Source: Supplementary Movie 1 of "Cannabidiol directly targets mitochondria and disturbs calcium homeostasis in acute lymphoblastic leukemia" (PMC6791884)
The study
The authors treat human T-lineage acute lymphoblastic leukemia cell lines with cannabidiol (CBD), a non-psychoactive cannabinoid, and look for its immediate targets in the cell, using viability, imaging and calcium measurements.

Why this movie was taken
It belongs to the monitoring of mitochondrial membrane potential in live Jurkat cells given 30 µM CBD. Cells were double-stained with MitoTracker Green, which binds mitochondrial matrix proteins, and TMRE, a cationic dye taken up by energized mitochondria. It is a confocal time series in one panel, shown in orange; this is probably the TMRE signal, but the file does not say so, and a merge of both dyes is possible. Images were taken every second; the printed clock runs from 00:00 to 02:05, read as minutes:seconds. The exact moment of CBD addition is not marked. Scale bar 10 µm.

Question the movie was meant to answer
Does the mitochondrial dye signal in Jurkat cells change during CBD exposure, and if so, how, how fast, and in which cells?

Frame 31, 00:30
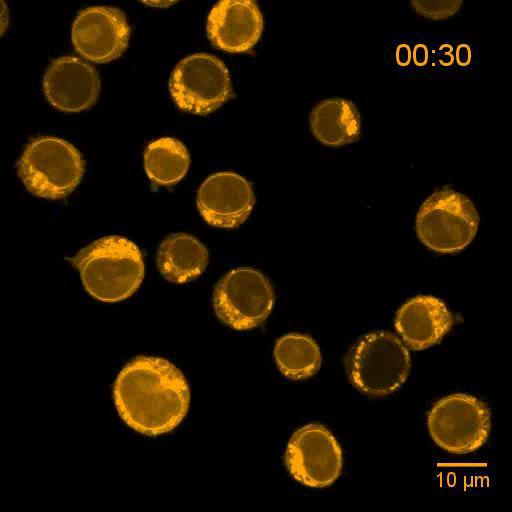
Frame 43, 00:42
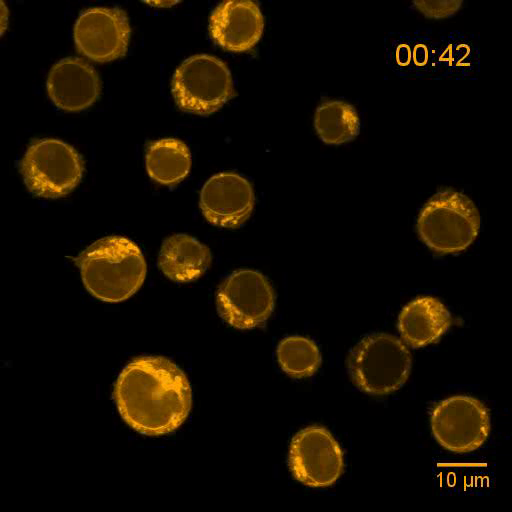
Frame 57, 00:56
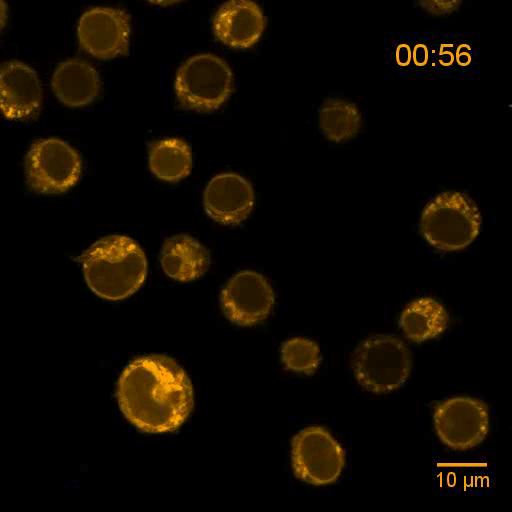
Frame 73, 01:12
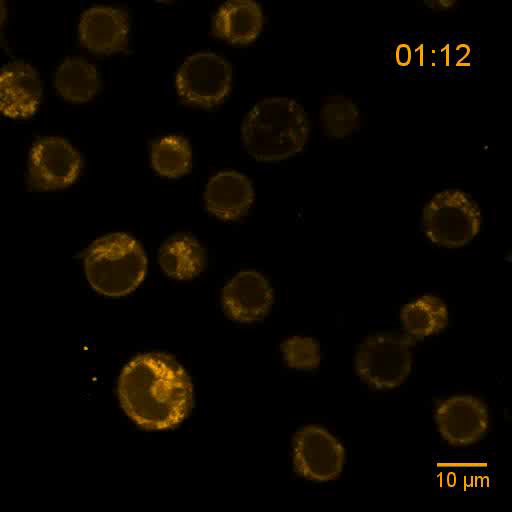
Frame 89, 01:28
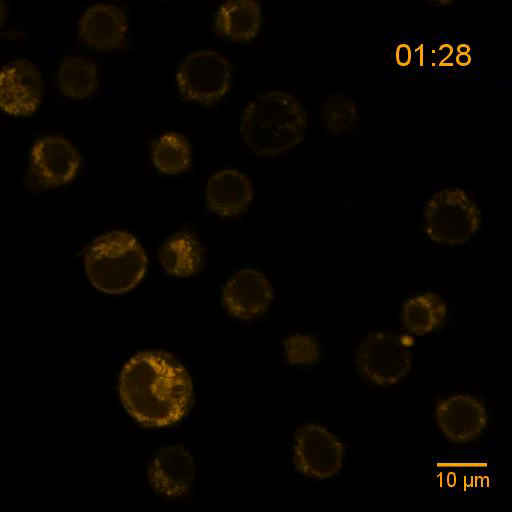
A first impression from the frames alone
Small dye-bearing particles appear only after the jolt and could be drug aggregates. Seen: in the sampled frames before 00:29 the medium between cells is essentially empty. From 00:30–00:32 onward, drifting specks recur (for example 00:32, 00:35, 00:46, 00:50, 00:57, 01:04–01:15, 01:36, 01:47), and some are brighter than the fading cells. Inference: the change independently supports liquid addition at about 00:29–00:30. Known: CBD is very hydrophobic, and 30 µM in aqueous medium can be hard to keep dissolved. Guess: the specks could be CBD microdroplets that take up the lipophilic cationic dye. They would then mark drug arrival, make the delivered dose uneven and act as a small dye sink. Debris or cell fragments lifted by pipetting is the simpler rival.

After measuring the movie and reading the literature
Glowing specks appear only after the jolt
In one movie of stained leukemia cells, small glowing specks and three stray cells drift into previously empty fluid only after an apparent addition of liquid; what the specks are was not tested, and stirred-up or carried-in debris is the likeliest guess.

The decisive tests, vehicle addition and CBD plus dye without cells, are not available, so what the specks are is untested. What can be settled is that they appear when the first reader said.

Specks above threshold occur in 0 of 29 frames before the jolt and 68 of 96 after it. Using only clearly coloured objects it is 0 of 29 against 31 of 96, and in the presumed keyframes of the video 0 of 3 against 8 of 8. Artificial spots placed in the early frames were all found. Against this, lower thresholds do give weak hits before the jolt, in 11 of 29 frames at threshold 12, so the absence is claimed only for objects brighter than 20. More than half of the later detections are grey (62 of 117), which I take as chroma lost in coding. The frames are not independent: 25 bright detections form about 16-22 linked tracks, an upper-end count.

Liquid addition is well supported. Frame 30 shows a shear, frames 30-31 the largest field shift, and Fig. 4a marks CBD at about the same fraction of the recording. The specks add to a fact the paper already plots. The printed clock may be compressed about sixfold, an inference from comparing the curves.

CBD droplets are not shown. Three whole cells also arrive after the jolt and none was found before it. Flow that delivers loose cells would also bring stained debris, and cells had protrusions before the jolt. I put disturbed or carried-in material at about 70%. Two measurements sit badly with a simple burst of debris: specks recur to the end of the movie, and the brightest dim about twofold while bright cell pixels dim nearly fourfold. The second is biased by choosing bright objects. A spot on a cell edge that brightened while its host faded looked like dye uptake, but it sharpened at the same time, so focus explains it.

Droplets remain possible at about 12-15%. The buffer was HBSS with 0.1% BSA, though the CBD was prepared in medium with 5% serum. CBD aggregation in low serum is already reported by bulk scattering and filtration (PMC9266539). Only the imaged appearance of dye-bearing specks in this one movie is left as new. Fig. 4, the supplements and the passages read do not mention them. Real, single-movie, and probably an ordinary handling effect.

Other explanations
1) CBD droplets or aggregates holding TMRE, about 15%. For: timing; 30 uM; HBSS with 0.1% BSA; CBD aggregation reported at lower doses in low serum; the brightest specks dim less than cells (selection-biased). Against: working solution in complete medium with 5% FBS; fairly sparse specks (117 detections in 96 frames), though invisible small aggregates are not excluded; cells washed of excess dye; no evidence here that CBD takes up TMRE.
2) Vesicles or blebs shed by cells in response to CBD, about 10% as main source. For: protrusions and blebs seen; specks continue to the end. Against: specks from the first frames after the jolt, counts do not build up, protrusions precede the jolt.
3) Compression or detector noise, below 2% for the bright specks. For: low-threshold hits before the jolt; about half the post-jolt detections are grey (62/117). Against: coloured specks 0/29 versus 31/96 frames, keyframes 0/3 versus 8/8.
4) Particles unrelated to the addition, such as focus drift into a debris layer, a few per cent. Against: onset at the jolt, small whole-field shifts otherwise; axial drift was not measured directly.

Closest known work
PMC9266539 (passages opened): CBD raises light scattering in serum-free or low-serum medium; 0.22 um filtering of 0.5% serum medium removes its antiproliferative effect; it cites earlier dynamic light scattering evidence of aggregates at 12.5 uM in standard medium. Same: CBD aggregation at doses below 30 uM, serum dependence. Differs: other cells and medium, bulk scattering, no TMRE, no imaged particles. Left as new: only the imaged, timed appearance of dye-bearing specks in this movie, with unknown identity.
PMC6791884 (source, passages and Fig. 4 opened): addition time plotted, no particles reported.
PMC7962959 (search opening only): CBD loaded into lipid emulsions; different system.
Searches on dye in drug precipitates, colloidal aggregates by confocal, and CBD with TMRE and extracellular particles gave no match; titles and abstracts of open papers only.

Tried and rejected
First detector on any colour channel: dominated by coding residue, replaced. Speck dimming versus cells as a droplet test: biased by selecting bright objects. Speck colour as dye identity: one display colour, and 62/117 detections are grey. Free-window tracking of the edge spot jumped to the host cell; fixed window used, and the width test then pointed to focus. Medium background as dye release: clipped near zero. Estimate of about ten bright particles: linking gives 16-22 tracks, dropped. First cell-arrival search missed two of three visible arrivals, replaced. Sizing by Brownian motion: frame interval uncertain, not attempted. Vehicle, medium-only and cell-free tests cannot be run.

